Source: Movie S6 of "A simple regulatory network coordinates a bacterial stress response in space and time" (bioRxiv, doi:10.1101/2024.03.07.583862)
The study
The authors grow E. coli (AB1157 background, flhD deleted) in narrow microfluidic trenches of the mother machine type, with medium flowing continuously past the open end. They add hydrogen peroxide and follow fluorescent reporters for promoters of genes in the OxyR regulon in single cells.

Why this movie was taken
It shows the control strain for a dual-reporter experiment. Each cell carries two reporters of the same promoter, PgrxA (glutaredoxin-1). Top panel: PgrxA-mYPet (yellow fluorescent protein) on a multi-copy plasmid. Bottom panel: PgrxA-CFP (SCFP3A) inserted in the chromosome. Both panels are greyscale views of the same trenches; brighter means more reporter protein. Medium with 100 µM H2O2 flows from time 0, with untreated growth before that. Frames are 3 min apart, from -126 to 561 min on the printed clock. Scale bar 10 µm. The open end of the trenches is not labelled in the frames.

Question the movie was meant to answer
How does expression from the plasmid and chromosomal copies of the same promoter compare in the same cells before and during H2O2 treatment?

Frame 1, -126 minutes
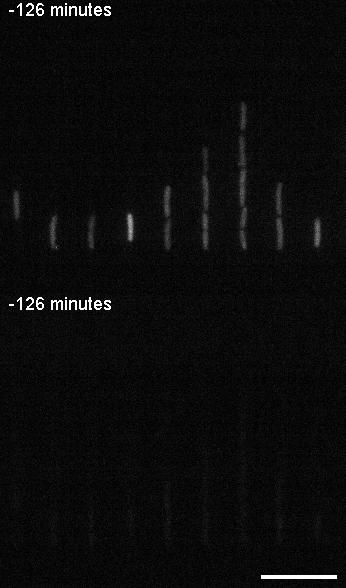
These *E. coli* cells are growing in single file without added peroxide, and their OxyR regulon is probably near its basal state. OxyR is a transcription factor that senses H2O2 directly: known biochemistry shows that peroxide drives a disulfide bond within it, and the oxidised form activates promoters such as PgrxA. Glutaredoxin-1, the grxA product, uses glutathione to reduce OxyR again, while other regulon members, the peroxidase AhpCF and catalase KatG, destroy the peroxide. Deleting flhD removes flagella, so cells cannot swim out of the trenches; growth pushes surplus daughters toward the open end, probably the end opposite the one where most files line up.

Nine trenches hold from one cell to about five. Plasmid PgrxA-mYPet is already detectable in all of them, showing leaky or low-level transcription multiplied by copy number, whereas chromosomal PgrxA-CFP barely rises above background. Some of that gap could come from mYPet being the brighter protein or from display scaling, so it is not a direct expression ratio. Two lone cells, one in the fourth trench and one in the last, carry roughly 1.5 to 2 times the mYPet of their neighbours without a matching CFP excess, which hints at more plasmid copies rather than stronger OxyR activation. Peroxide will test whether both copies follow the same OxyR signal.

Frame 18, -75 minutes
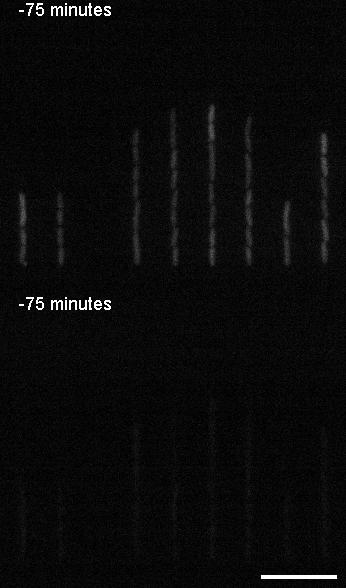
The cells are growing steadily without any sign of OxyR induction. Files with room to extend roughly double in length in these 51 minutes while adding septa, which implies a doubling time of about 45 to 50 minutes. The longest file instead shortens abruptly three times as outermost cells leave, and two other long files each lose one as well, supporting the earlier inference that the open end lies opposite the aligned ends. The brightest lone cell is gone from its trench within three minutes, leaving it empty, so its suspected plasmid excess cannot be followed; the leftmost trench drifted out of view and another entered on the right.

The second bright lone cell does found a file, now second from the right, and its mYPet falls to about half as that file doubles in length. The newly visible file carries brighter mYPet cells at its outer end, and these fade by about a third in half an hour. Both declines match simple dilution of stable mYPet by growth, with new synthesis adding little beyond what the neighbours make. Chromosomal CFP stays barely detectable, bright cells included, so plasmid-specific variation remains more likely than differing OxyR activity, though such faint CFP could hide modest differences.

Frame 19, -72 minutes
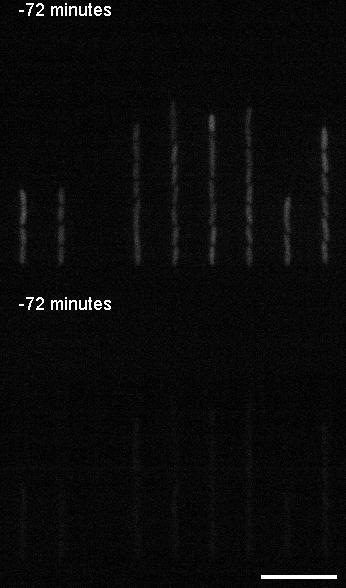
The cells keep growing at an untreated pace while the trench sheds a newborn daughter. In the longest file, the outermost, mYPet-rich cell was close to 5 µm long three minutes ago, and only about its inner half remains, still bright. The likeliest sequence is that it completed septation and its outer daughter was carried away by the flow, since boundaries deeper in that file shift only slightly outward and the file is shorter at one end only. CFP shortens with it, so a cell has left and neither reporter has been degraded.

The other measurable files lengthen by roughly 4–6%, matching the earlier estimate of a 45 to 50 minute doubling. This further outer loss supports the open-end assignment. The retained half's brightness fits inheritance of stable mYPet, possibly with plasmids, by that daughter. Chromosomal CFP stays barely above background, with no sign that OxyR has been activated.

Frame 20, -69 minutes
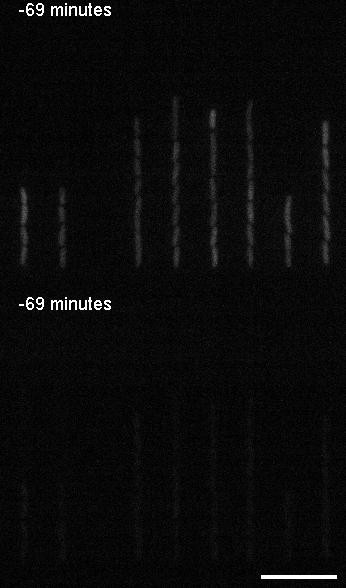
The cells keep growing at their untreated pace, and this time no trench loses a cell. Files lengthen by roughly 4–6%, about 0.5 µm in short ones and nearly 1 µm in the longest, so extension is distributed along the file and the outermost cells are pushed by everyone behind them. That again fits a doubling time near 45 minutes.

In the second trench from the left, the outermost cell pair shows a clearer mYPet gap at its midpoint, probably a septum closing as FtsZ-directed constriction separates two cytoplasms. The file does not shorten, so both daughters remain. The bright cell left behind by the previous loss moves outward with its file, still about 2 µm long and brighter than its inner neighbours, supporting the view that it is an intact daughter.

Neither reporter rises beyond noise. Chromosomal CFP remains barely detectable, so OxyR still shows no sign of activation.

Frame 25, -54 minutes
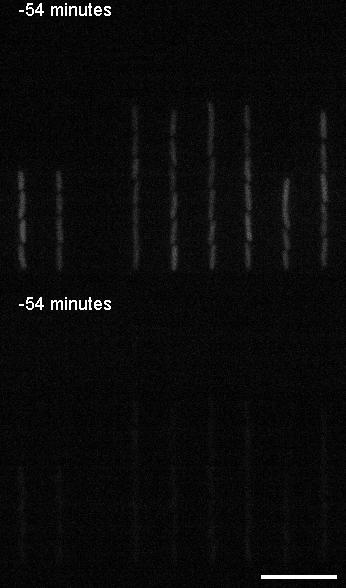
The cells keep making biomass at their untreated rate, and the full trenches are now at steady state, with growth balanced by loss. The three short files, which lose nobody, lengthen by about 25–30% in 15 minutes, a doubling time of roughly 40–47 minutes. All five long files instead shed outermost cells, each at its own time, and end at similar lengths. Flow probably removes whatever growth pushes past a fixed point near the open end.

The small mYPet-rich daughter retained earlier is among those lost, gone by -66 minutes, and dimmer cells remain in its trench. Because outer lineages are swept away, any plasmid-rich state there is lost with them, while the innermost cells persist as founders. In the short file second from the right, the inner cell appears to divide, while its outer neighbour reaches about 6 µm without a clear septum, so division is not synchronous.

mYPet still differs modestly between neighbours, but chromosomal CFP stays barely detectable, giving no sign of OxyR activation.

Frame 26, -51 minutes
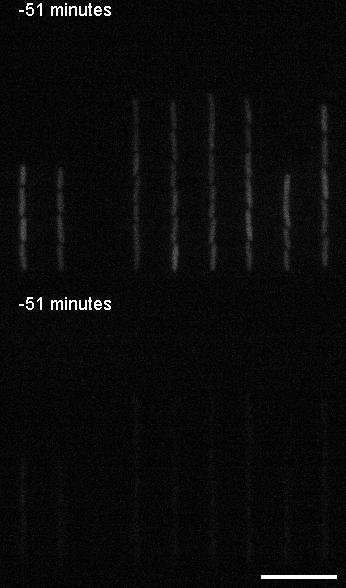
The cells keep growing without peroxide, and no trench loses one this time, so the steady state described for the full trenches holds only on average, between losses. The five long files each extend about 1 µm toward the open end, and the short ones lengthen by several percent, in line with a doubling time near 45 minutes. Losses therefore come as separate shedding events while growth behind them is continuous.

In the fourth occupied trench, the innermost cell is becoming mYPet-rich where it sits. It was no brighter than its neighbours 20 minutes ago and has gained roughly half again since -66 minutes, so it is making extra reporter rather than having inherited it. At the closed end, growth pushes its relatives out rather than the cell itself, so its lineage should persist. Its CFP is not raised and is if anything a little below that of other closed-end cells. Since both copies share OxyR, a plasmid-specific cause such as a rise in copy number is likelier than a pulse of OxyR activity, though CFP is close to noise. Neither reporter indicates induction across the trenches.

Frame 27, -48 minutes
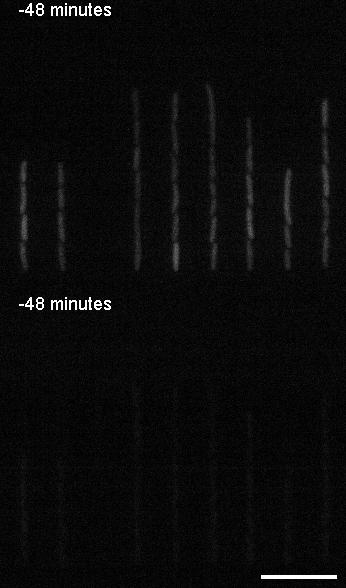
The cells keep growing untreated, and one full trench sheds. In the third file from the right, the outermost cell is gone: the file shortens by about 2.5 µm although the cells behind it kept growing, so roughly 3.5 µm, one whole cell, has left. Chromosomal CFP retreats by the same amount, as expected for a lost cell rather than lost reporter.

The other files extend about 3–6%. The longest reaches about 24 µm and holds its outer cell, which is beginning to lean out of line, so the earlier idea of removal at a fixed point was too strict. Loss probably also depends on completed septation and on weak friction with the trench wall giving way to flow.

In the fourth occupied file, the innermost cell stays at the closed end, about 3.6 µm long, and its mYPet keeps climbing, to about twice its level before -66 minutes, with a sharp step at its outer boundary. That step suggests two separate cytoplasms, each making and keeping its own protein pool. CFP shows no matching rise or step, and neither reporter indicates OxyR activation.

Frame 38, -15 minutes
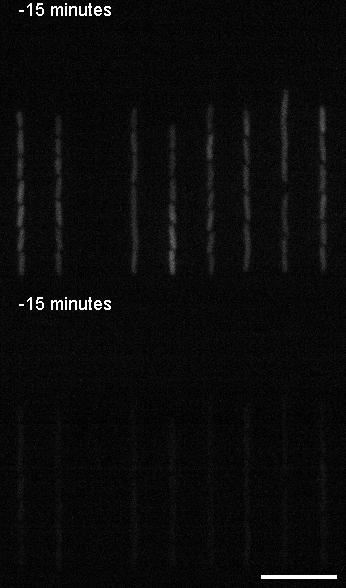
The cells keep growing at their untreated rate until the last short files fill their trenches. The second file from the right lengthens about 1.7-fold in 33 minutes, again matching a doubling time near 45 minutes. The two left files reach about 22 µm and then shorten as they begin shedding. In the fifth occupied trench, an outer cell bends sideways beyond its neighbours and then disappears, direct support for the open end lying there.

In the second file from the right, the outer cell, about 6 µm at -54 minutes, is now about 12 µm with no clear septum. Growth continues while division is delayed, perhaps because SOS-induced SulA blocks FtsZ, though neither reporter tests that. A gap of about 1.5 µm opens behind it in the last three minutes as it jumps outward.

The mYPet-rich founder peaks near -36 minutes at about two and a half times its starting level and divides at the closed end; both daughters stay brighter than most neighbours but fade as they grow, so the extra synthesis has ended and dilution takes over. The cell just outside them, ordinary until about -24 minutes, now begins its own mYPet rise. CFP follows neither surge. Such cell-by-cell bursts from the plasmid copy alone, without peroxide, suggest fluctuating plasmid number or plasmid-specific expression, with OxyR still inactive.

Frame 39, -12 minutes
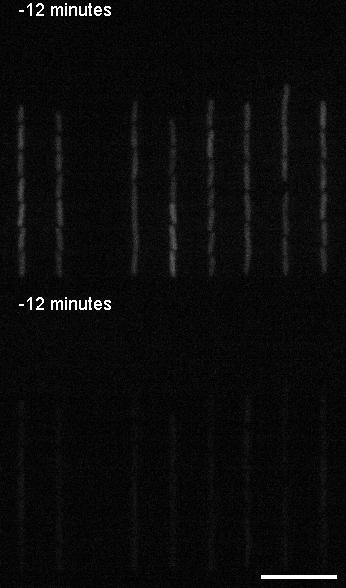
The cells go on growing untreated, and this time no trench loses one. Every file extends 0.6 to 1 µm, about 3–5%. That includes the two left files, so their plateau near 21 µm reflected cell loss balancing growth rather than arrested growth.

In the second file from the right, the septum-less cell lengthens from about 12.3 to 12.8 µm, so biomass synthesis continues at a normal rate while division is withheld. It is not sliding out steadily: the gap behind it stays near 1.5 µm, and its inner end hardly moves. Fluid, or an unlabelled ghost cell, may be trapped there. One file to its left, a long cell or cell pair shows a clearer mYPet dip midway, probably a closing septum.

In the founder's file, the third cell, just outside the two daughters, keeps gaining mYPet and is now about as bright as they are, while they fade by dilution. Its CFP shows no matching step, and OxyR still appears uninduced.

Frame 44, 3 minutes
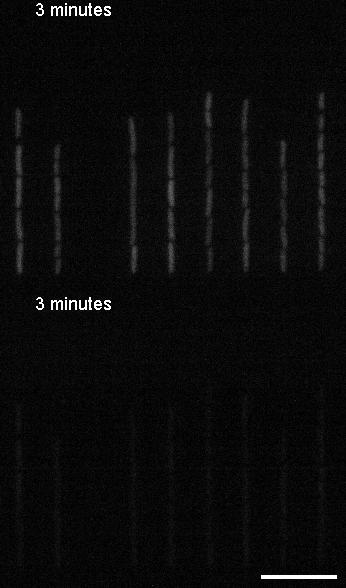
Peroxide has reached the medium by the printed clock, but the cells have had only three minutes to turn it into reporter. In other work OxyR is oxidised within about a minute, yet transcription, translation and fluorophore maturation each add delay. Averaged over all files, mYPet is about a tenth above its untreated level, barely outside its usual flicker, and CFP is unchanged, so any response is only just starting. Files that keep their cells still lengthen by about 2–4% in those three minutes, so growth shows no clear arrest.

Before treatment, the long cell in the second file from the right appears to divide off-centre, leaving a short inner daughter. Its outer part, roughly 10 µm long, is swept out between -6 and -3 minutes. Division was thus delayed, not abolished. The gap behind it closes, favouring trapped fluid over a ghost cell.

In the founder's file, the two daughters and the third mYPet-rich cell remain brighter than most without matching CFP, so plasmid-specific variation carries into the treatment.

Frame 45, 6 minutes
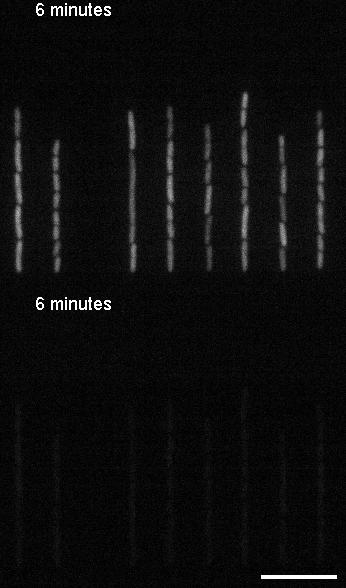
The cells are now answering the peroxide. OxyR has probably been oxidised within the first minutes and is driving PgrxA, because plasmid mYPet about doubles in nearly every file in three minutes, far above earlier flicker. mYPet is known to mature within minutes, so this signal probably reflects transcription begun soon after peroxide arrived.

The gain differs between cells. In the second file from the right, the cell next to the innermost one now clearly outshines both neighbours, having barely differed before, whereas the two innermost cells of the fourth file from the right, already dim, gain less than any others. The founder's relatives stand out less, because cells elsewhere have caught up. Plasmid number, peroxide exposure or chance bursts could each explain this.

Chromosomal CFP shows no clear rise, even there. Fewer promoter copies, a dimmer protein and slower maturation could hide it, so this does not show a silent chromosomal promoter.

Files that keep their cells lengthen by 1 to 4%, and two others shed outer cells. Growth continues, perhaps already a little below the untreated pace.

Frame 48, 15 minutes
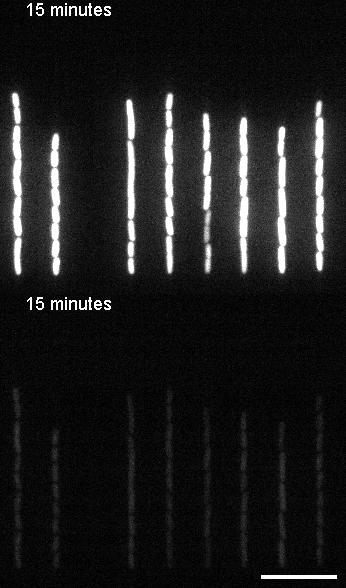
The OxyR response now shows from both copies of PgrxA: plasmid mYPet keeps climbing steeply, and chromosomal CFP rises in every file, visible on average by 9 minutes and three to four times its untreated level by 15. Its earlier faintness therefore did not mean a silent promoter. Lower copy number, a dimmer protein and perhaps slower maturation could all account for the later CFP detection. Most mYPet has reached the display ceiling, so its fold-change and most cell-to-cell differences are no longer readable.

In the fourth file from the right, the two innermost cells lag well behind their outer neighbours in mYPet, but for different reasons. The innermost is also weakest in CFP, at about half the level of closed-end cells elsewhere, so its OxyR response is probably weak or late. Its outer neighbour makes as much CFP as the rest of the file yet little mYPet, as expected if it holds fewer plasmids.

Files that keep their cells lengthen about 8–13% in nine minutes, against about 15% expected, and growth since peroxide arrived corresponds to a doubling time of roughly 60 to 70 minutes. In other mother-machine work, 100 µM H2O2 cut elongation about two-fold at once (PMC9827559). Division can still finish: the innermost cell of the third file separates into two.

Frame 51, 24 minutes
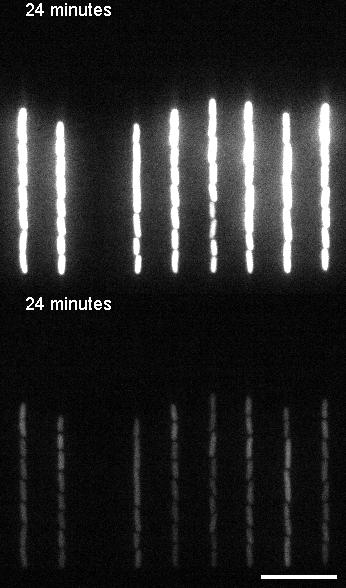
The cells keep driving PgrxA hard, and chromosomal CFP nearly doubles above background in these nine minutes, so OxyR activation is sustained. CFP now differs along the files: outer cells tend to be brighter than those at the closed end, though not always the outermost. In other mother-machine work, outer cells scavenge H2O2 and shield those deeper in (PMC10935545). That could explain this trend, but cell age or chance could contribute. Saturated mYPet cannot test it well, and the apparent widening of cells there is glare rather than swelling.

In the fourth file from the right, both mYPet-poor inner cells divide, leaving four daughters about 2 µm long. All brighten. The innermost pair still has only about half the CFP of closed-end cells elsewhere, so a weaker OxyR response, perhaps from lower peroxide exposure, persists there. The next pair has ordinary CFP for that file but the lowest mYPet, so few plasmids remain likely for it.

Files that keep their cells lengthen 8–11%, so growth remains slowed without worsening. Four others shed outer cells.

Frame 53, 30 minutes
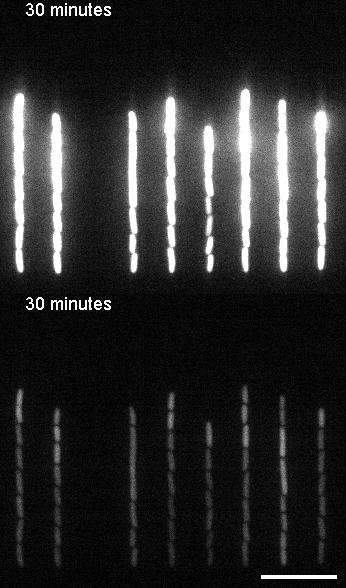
The cells keep OxyR-driven transcription running while still making biomass. Chromosomal CFP brightens again, modestly over six minutes, so new reporter still accumulates faster than growth dilutes it. The dimmest CFP cells in most files still lie at the closed end and the brightest farther out, so the trend fits shielding by outer neighbours but does not prove it.

Six files keep their cells and lengthen about 5–8%, against nearly 10% expected untreated. Growth therefore remains slowed, perhaps slightly less than before, though this is too short an interval to call recovery. The fourth file from the right and the rightmost file each shed an outer cell between 27 and 30 minutes.

In the mYPet-poor lineage, the two innermost daughters approach the mYPet ceiling although their CFP is still only about two-thirds of that farther out. The next two remain lower in mYPet with CFP equal to their outer neighbours', as expected if they carry fewer plasmids. In the third occupied trench, a cell about 10 µm long shows no clear septum in either reporter, so it grows while its division is probably delayed.

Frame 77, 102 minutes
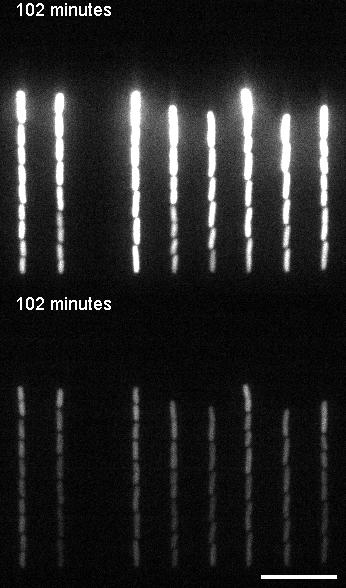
The cells have moved from building the response to living with the peroxide. Growth has recovered: after the third file loses its outer half by 54 minutes, including the long cell with no visible septum, the remaining cells double its length from about 12 to 24 µm by 102 minutes. That 47-minute doubling nearly matches the untreated rate, probably because AhpCF and KatG now hold internal H2O2 down.

Chromosomal CFP peaks at roughly eight times its untreated level around 30 to 48 minutes and then eases slightly overall; in other work a PgrxA reporter peaked at a similar time (PMC10935545). In closed-end cells of the second and seventh files it falls by nearly half. mYPet drops below the display ceiling in inner cells of the second, fourth, fifth and seventh files, while most outer cells stay saturated. As mYPet is stable, dilution now outpaces synthesis there, and weaker OxyR signalling behind scavenging outer cells is likely.

In the second and fourth files, inner cells sit sharply below their outer neighbours in mYPet, and CFP steps up by about half at the same boundary, so the two copies follow a shared OxyR difference. The innermost cell of the fifth file is the exception: dim in mYPet with CFP at least as strong as its neighbour's, it probably carries few plasmids.

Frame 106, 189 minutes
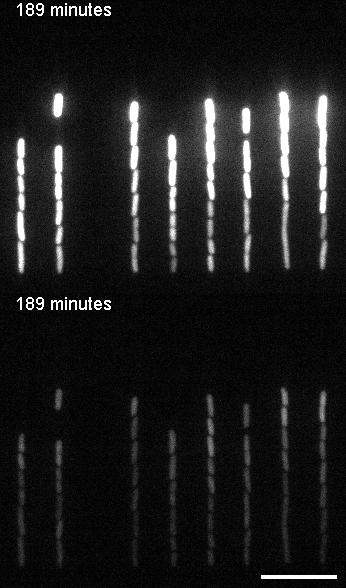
The cells have settled into peroxide-tolerant growth, and relaxation of the OxyR response now reaches nearly every file. The third file, saturated throughout at 102 minutes, has several inner cells below the mYPet ceiling, and inner CFP there falls to less than half. Dilution is exceeding synthesis from both PgrxA copies, while outer cells stay brighter. Growth is near the untreated rate: the third file lengthens about 17% between 132 and 144 minutes.

The two left files test shielding. Both shed outer cells before 174 minutes, shrinking to about 17 µm, and many of their inner cells then brighten in mYPet by 189 minutes. Losing scavenging neighbours probably exposes them to more H2O2, reactivating OxyR. CFP at those closed ends stops falling but gains only a few percent, and the short fourth file keeps two dim inner cells, so depth alone does not set expression.

In the seventh file, the innermost cell reaches about 9 µm without a clear septum yet has low mYPet and low CFP, so delayed division does not require high PgrxA output.

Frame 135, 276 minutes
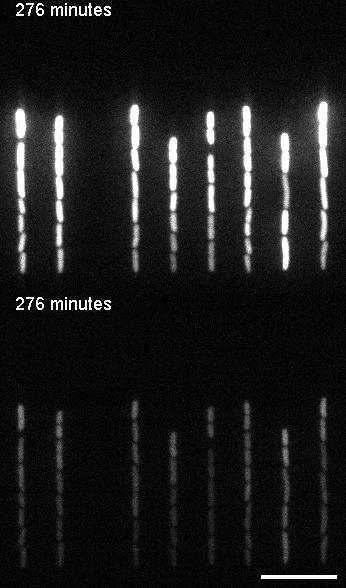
The cells keep growing in peroxide, but the seventh file shows that adaptation can fail locally and be rebuilt. Its inner cells double only about every 90 minutes from roughly 222 to 249 minutes. The file then loses over 9 µm of outer cells between 249 and 252, and growth nearly stalls until about 276 while other files keep doubling every 45 to 55 minutes. Over those minutes the two innermost cells climb to the mYPet ceiling and their CFP nearly doubles. Loss of scavenging neighbours probably raised peroxide there, and slow growth would also let both reporters accumulate; agreement of the two copies favours genuine OxyR reactivation. The next cell outward stays mYPet-dim with CFP close to theirs, so it probably holds fewer plasmids.

The leftmost file lengthens about 27% between 189 and 204 minutes, near the untreated rate, and its inner cells later slip below the mYPet ceiling as their CFP falls by about a quarter, as expected if regrown neighbours restore shielding.

The fourth and fifth files also shed around 261 minutes, yet their innermost cells stay dim; only cells midway along the fifth brighten clearly in mYPet. Shielding loss alone is therefore too simple an explanation; scavenging capacity may differ between cells.

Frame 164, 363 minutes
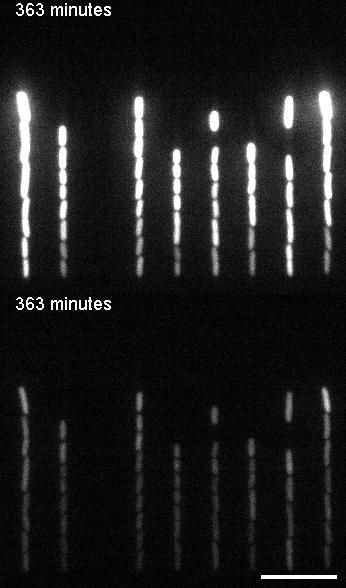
The cells hold a near-steady state in peroxide: PgrxA output stays lowest near most closed ends, and growth there continues. The seventh file has recovered from its stall, its inner cells doubling about every 45 to 50 minutes again, and the two innermost extend from about 7.5 to 12 µm in 30 minutes. As they grow, their mYPet and CFP both ease from their high levels.

Their mYPet-dim neighbour does not recover. It stays near 5 µm until 333 minutes, is pushed to the open end by dividing relatives, and is gone by 348. That changes my plasmid-only reading: this cell was barely growing, so dilution cannot be keeping its mYPet low. Its CFP is still comparable to other cells', so few plasmids remain plausible, perhaps combined with damage or weak protein synthesis.

The leftmost file's inner cells return to the mYPet ceiling, and their CFP rises by about half over the same 45 minutes, so plasmid and chromosomal copies answer together there. The third file drops by about 5 µm between 318 and 333 minutes, yet its innermost cells are still dim in mYPet, again weakening a simple shielding account. In the fifth and seventh trenches, detached outer cells are probably on their way out.

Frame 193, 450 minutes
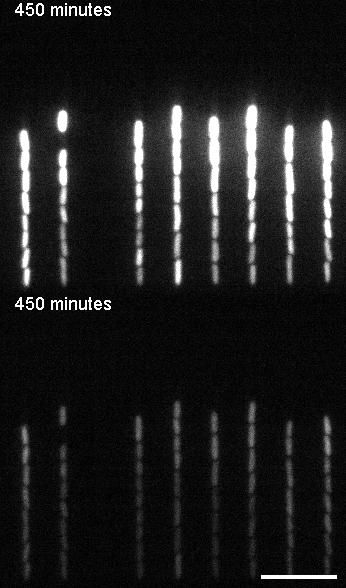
The cells keep growing at nearly the untreated rate in peroxide, while high PgrxA output moves from one closed end to another. The leftmost file lengthens about 28% between 420 and 435 minutes, a 42-minute doubling.

In the fourth file, the innermost cell climbs to the mYPet ceiling over about two generations, and its CFP roughly doubles, most of it between 360 and 384 minutes. That file had just lost outer cells at 360, and was short again at 393 and 402 to 408, so reduced shielding and renewed OxyR activity probably drive both copies. At the end, the next cell outward is dimmer in both reporters, by about a third. Yet the sixth file was also short at 363 and again at 408, and its innermost cells stay dim in both, so file length alone does not predict the response. The seventh file's inner cells fall below the mYPet ceiling and lose about 40% of their CFP, as expected if dilution again exceeds synthesis.

The detached outer cells seen at 363 minutes are gone by 378, but one in the fifth trench at 408 probably stays as the file grows up to it, so separation does not guarantee loss.

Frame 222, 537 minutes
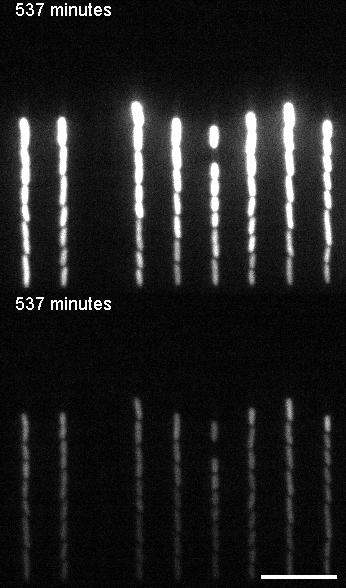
The cells still hold a near-steady state in peroxide, with PgrxA output rising and falling locally while growth stays close to the untreated rate. After losing its outer cells between 480 and 483 minutes, the second file lengthens from about 18 to 22 µm in the 15 minutes after 492, a doubling of roughly 50 minutes.

In the fourth file, the innermost mYPet falls from the ceiling to clearly dim over about two generations, and CFP there falls by about a third. That suits a passing OxyR-driven pulse followed by dilution better than a stable plasmid-rich lineage, though copy-number control could also restore the average. The second file's inner cells gain about half again in mYPet, but most of that comes by 468 minutes, before the 480-minute loss, so that loss did not cause it; shedding near 444 and 465 may have contributed.

The two reporters agree within files better than between them. The third file's sharp mYPet step has a CFP counterpart, rising about 1.7-fold at the same boundary. The leftmost file's inner cells saturate mYPet, whereas the rightmost file's stay well below the ceiling with CFP as high or higher. Plasmid variation therefore probably overlies a shared, position-dependent OxyR response.

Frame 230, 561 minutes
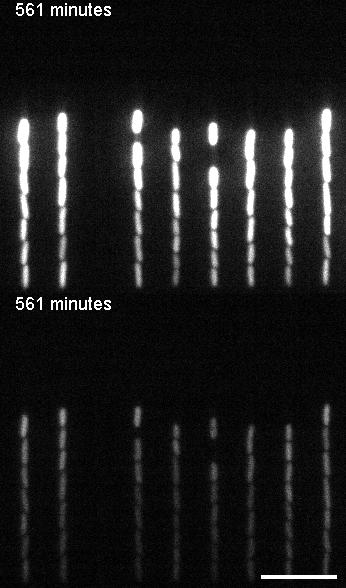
The cells end the movie in a peroxide-tolerant steady state, with growth, shedding and a moderated OxyR response roughly balanced. The sixth file loses at least 6 µm of outer cells by 552 minutes, then regrows about 13–15% in nine minutes, close to the untreated rate.

In the third and fourth files, the mYPet-dim inner lineages extend about 1.4-fold in 24 minutes, matching a doubling time near 45 minutes. Dim cells are thus growing well and pushing their relatives outward. The third file's sharp step softens, so cells nearing the open end probably raise PgrxA output, consistent with greater peroxide exposure.

In the fifth trench, the detached outer cell is probably replaced by its inner neighbour between 558 and 561 minutes, so my inference of a cell staying put at 408 is less secure.

CFP remains about six to seven times its untreated level and is weakest deep in most files. Where mYPet steps up along the fourth and fifth files, CFP steps up at the same place by about 1.5-fold or more. Both copies therefore follow peroxide and mostly report the same differences between cells, while plasmid number probably adds variation on top; saturated mYPet prevents a quantitative comparison in outer cells.

